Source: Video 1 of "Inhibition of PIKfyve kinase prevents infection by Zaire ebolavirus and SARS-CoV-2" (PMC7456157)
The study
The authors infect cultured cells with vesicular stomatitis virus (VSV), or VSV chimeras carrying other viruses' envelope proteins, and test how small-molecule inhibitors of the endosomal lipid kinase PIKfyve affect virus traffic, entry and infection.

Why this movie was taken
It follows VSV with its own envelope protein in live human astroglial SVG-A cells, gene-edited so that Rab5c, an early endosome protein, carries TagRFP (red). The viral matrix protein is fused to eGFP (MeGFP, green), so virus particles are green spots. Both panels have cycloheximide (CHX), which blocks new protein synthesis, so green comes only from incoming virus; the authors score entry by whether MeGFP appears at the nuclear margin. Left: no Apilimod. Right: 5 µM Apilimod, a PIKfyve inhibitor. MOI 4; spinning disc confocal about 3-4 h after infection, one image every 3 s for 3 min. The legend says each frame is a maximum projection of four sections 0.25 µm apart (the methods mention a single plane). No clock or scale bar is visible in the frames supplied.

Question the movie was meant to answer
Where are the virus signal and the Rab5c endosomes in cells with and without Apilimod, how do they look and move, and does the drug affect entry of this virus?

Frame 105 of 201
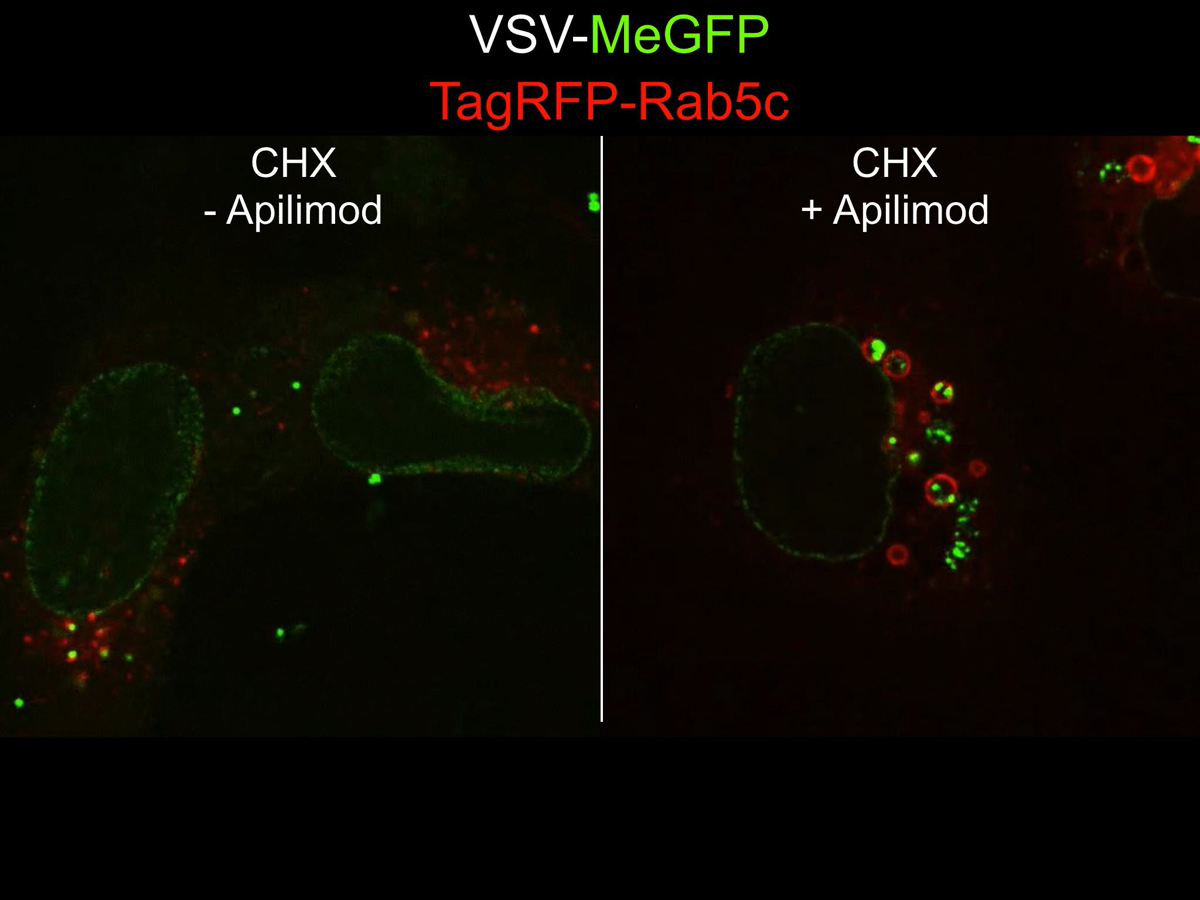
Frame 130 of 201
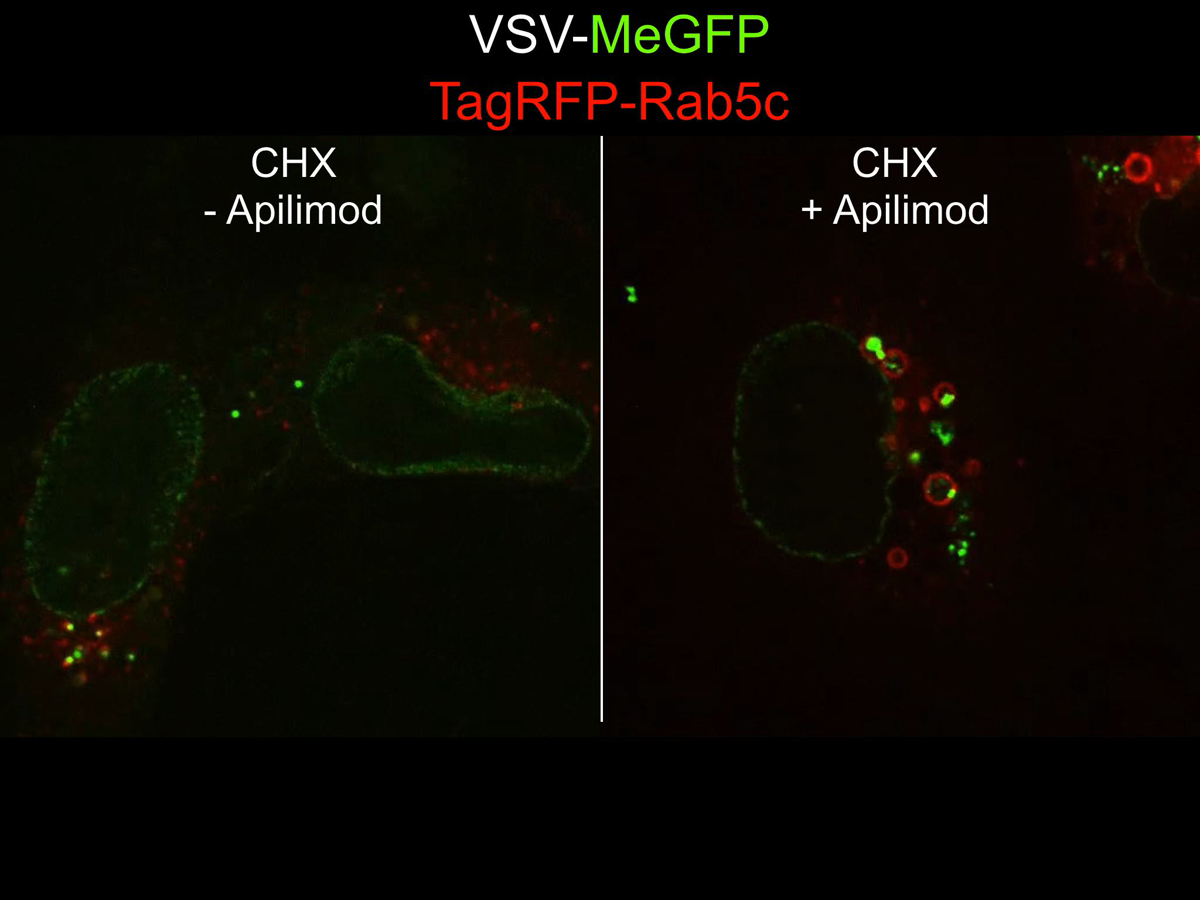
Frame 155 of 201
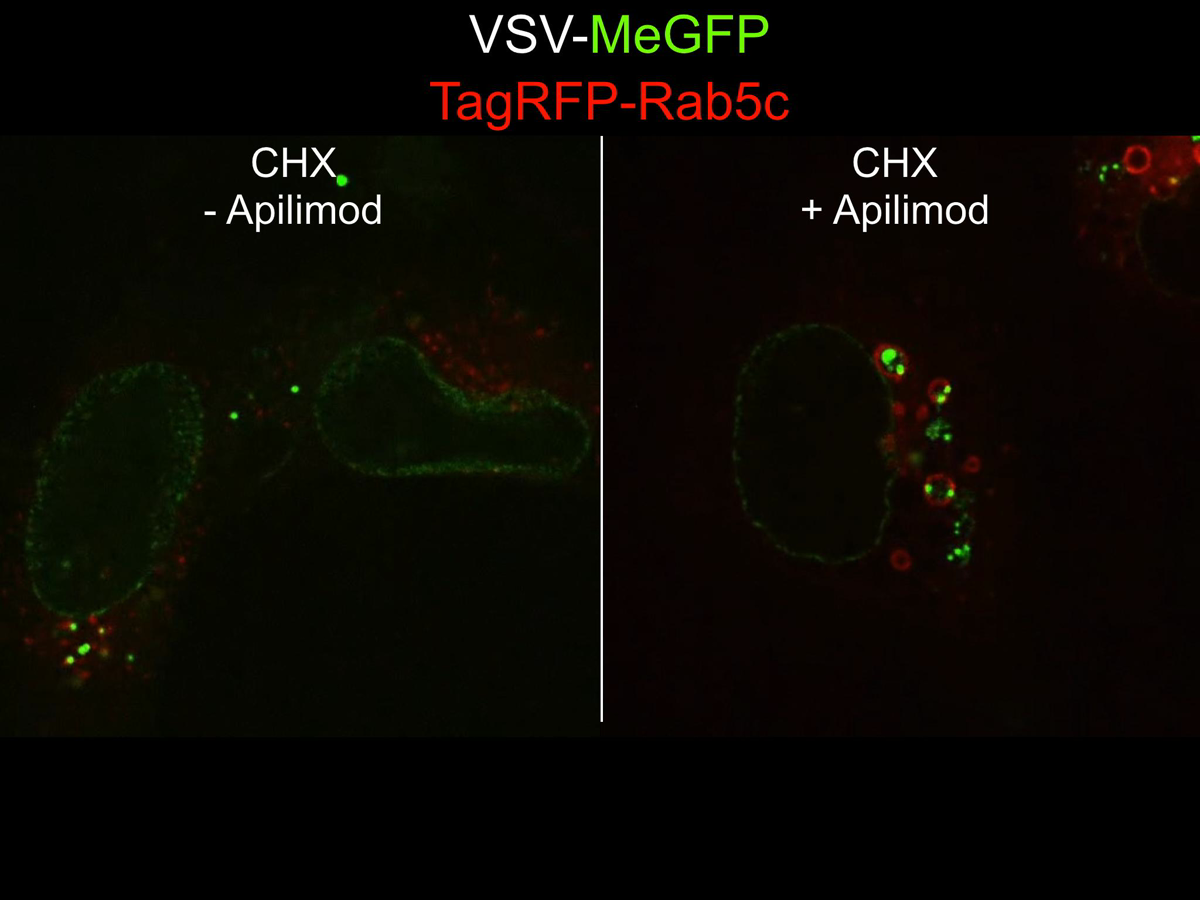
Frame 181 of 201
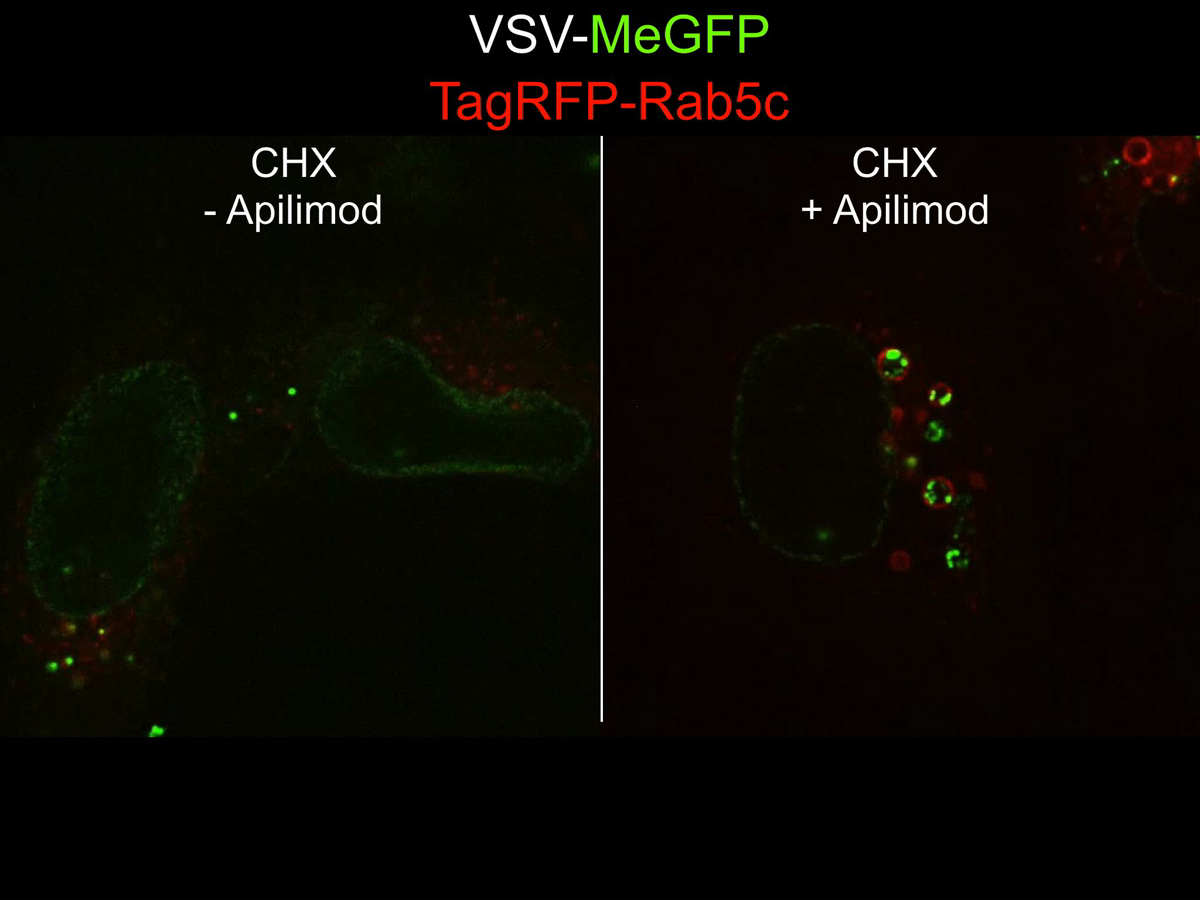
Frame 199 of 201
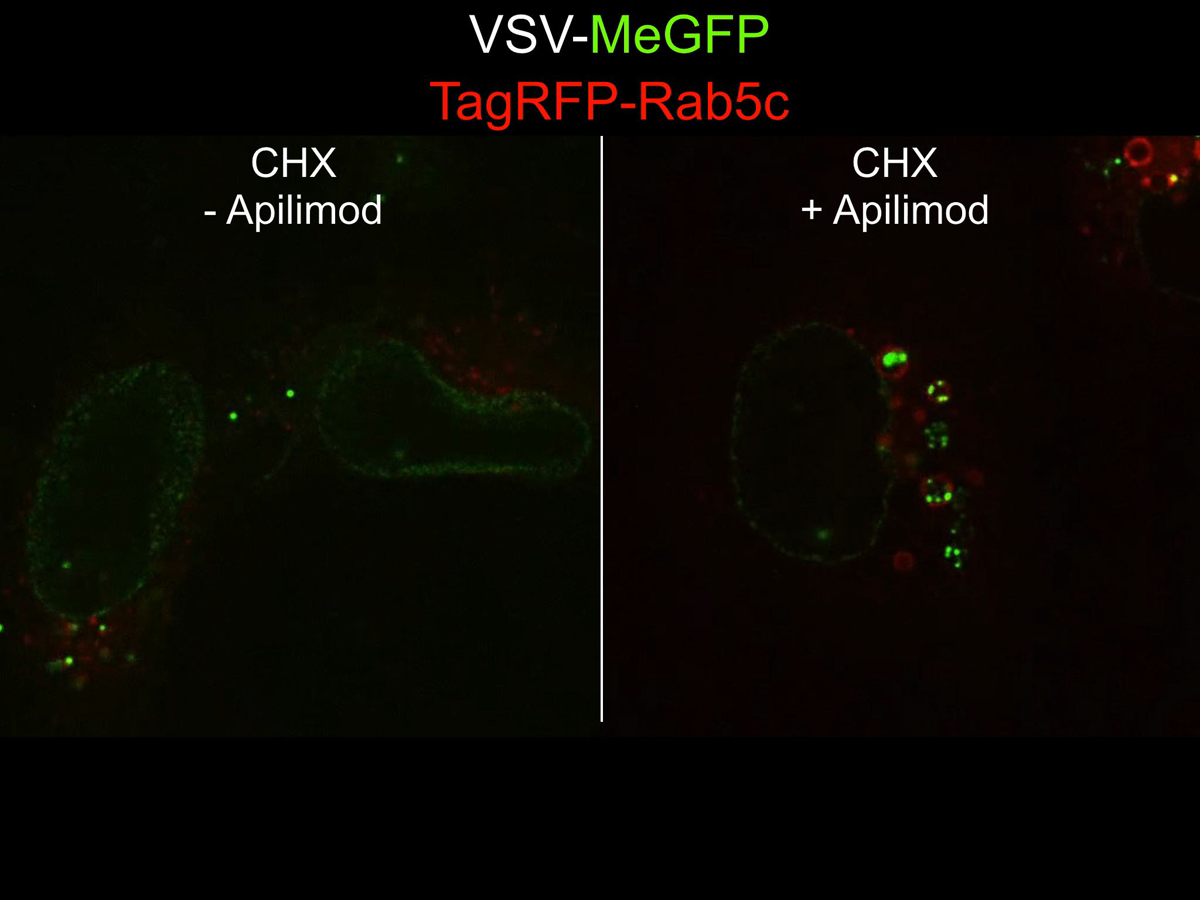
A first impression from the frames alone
Two swollen Rab5c endosomes touch, part, touch again and then fuse into one rounded compartment with pooled virus. Frames: two complete Rab5c rings lie in contact at frames 27-68, are separated at 79-105, and are close again at 125-142. By 148 there is one larger ring holding the big virus clump plus the smaller spots, and it stays single to 199. Established: Rab5 effectors tether early endosomes before homotypic fusion, and PIKfyve inhibition swells endosomes. Inference: fusion without matching fission may be part of how Apilimod vacuoles grow, and long contact alone is not enough to trigger it. Virus in the lumen acts as an accidental content-mixing marker. This is one event only.

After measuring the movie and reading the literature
Two drug-swollen endosomes touch, part, then merge
In one cell treated with a PIKfyve blocker, one pair of virus-loaded swollen early endosomes touches, drifts apart, touches again and then appears to merge into one rounder compartment holding the virus from both.

What cannot be tested comes first. There is one event, in one pair, in one cell. There is no 3D stack, fluid dye or usable untreated match, and neither of the 2 other movies showed a second clear fusion at the frames sampled. Cause, rate and drug dependence are open.

PIKfyve makes PI(3,5)P2 on endosomes, and blocking it makes endosomes swell. Rab5 and its effectors tether early endosomes before fusion (established). Here the right vacuole is a clean ring of radius about 11.5 px with faint moving spots; the left, about 9 px and poorly constrained, holds a saturated virus clump and a smaller bright spot. The rings are close or touching to about frame 66, separated by a dark gap from about 68 to 128, and close again from about 131. At 143/144 there are two outlines and a waist; at 145/146 the waist opens and green spreads along the old boundary; at 147/148 one oval encloses everything. The oval rounds from an axial ratio of 1.59 to 1.03 by frame 180, and virus from both halves moves within one outline to frame 200.

Against this reading: the numerical wall profile was inconclusive, green in the pair is noisy, ellipse fits fail at several late frames where virus hides the rim, and the first contact was not always tight. Overlap in depth would nevertheless leave crossing arcs, and loss of one ring would lose its virus; neither is seen. I put true fusion at about 0.9. Fluid mixing is inferred. The merged radius, 14.05 px, cannot distinguish conserved area from conserved volume.

The broader reading is only partly supported. One of this pair's two contacts ended in fusion, so apparent contact alone is not sufficient. Adjacent rings in Movies 2 and 3 also persist, but I did not count them, and those movies loop every 80 frames. Untreated cells have no resolvable rings. Nothing here measures fission. The file holds about 100 distinct images, more than the roughly 60 the legend implies, so timing is loose.

The passages I read of the source paper report enlargement and cite reduced fission, not this event; Fig. 3E is a still. Published work already explains it: lysosome coalescence under PIKfyve inhibition (PMC8610251), PIKfyve as a negative regulator of endosome fusion (PMC6150535), and Rab7-dependent vacuole fusion (PMC10803372). What remains is one clear live example in Rab5c vacuoles, with two virus loads pooled.

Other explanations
1) Overlap in z (one vacuole sliding over the other in a 4-section projection), about 0.05. For: projection, no 3D data. Against: overlap should leave two crossing circles; instead one smooth oval without an inner arc appears and rounds up.

2) One vacuole leaves focus and the other takes its place, about 0.02. Against: both virus sets retained and the final ring is larger than either parent. The green total is too noisy to decide alone.

3) One dumbbell compartment joined from the start, about 0.03. For: a red blob bridges them at frames 1-9. Against: clear gap at 74-119, no visible virus exchange before 145.

4) Engulfment, about 0.02. Against: no inner red ring.

5) Splice, bleaching or display artefact, below 0.01: smooth before and after.

6) Fusion not caused by Apilimod: not excluded. Untreated cells show small Rab5c dots without resolvable rings, so no matching count was possible. This rivals the drug link, not the event.

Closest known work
Nearest opened: PMC8610251 (passages): lysosomes coalesce under PIKfyve inhibition including apilimod, thought to come from reduced fission or reformation after fusion. It cites Choy et al. 2018 (not opened) and notes that high-rate spinning disc imaging blocked coalescence by photo-damage. Same: drug, merging as the route to enlargement. Differs: lysosomes, and no single touch-part-fuse event in the passages read.

PMC6150535 (passages): apilimod vacuoles, PtdIns3P and EEA1; states PIKfyve is a powerful negative regulator of endosome fusion in a reconstitution assay. Differs: stills and biochemistry.

PMC10803372 (passages): Rab7-dependent fusion of late endosomes and lysosomes builds vacuoles after SB203580. Differs: late compartment, other drug.

PMC8186482 and PMC9359993 (search abstracts only): tethering, pore formation and kiss-and-run between endocytic organelles.

Left as new: one filmed Rab5c example in which two separate virus loads end up in one outline.

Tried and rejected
First crops were too low and missed the pair. The free left-ring fit jumped onto the virus spot at frames 136-142 and was discarded; the constrained fit gives only about 9 px. The offset wall profile was contaminated by saturated green and is not used. The earlier idea that membrane area is conserved is dropped as too uncertain. I looked for other fusions in this movie and in Movies 2 and 3: no clear second large-ring fusion, sampled not exhaustive. A small red blob by the left vacuole at frames 1-25 fades or joins it; undecided. Literature: 7 searches, open papers by title and abstract only, so absence of this exact sequence is weak evidence.

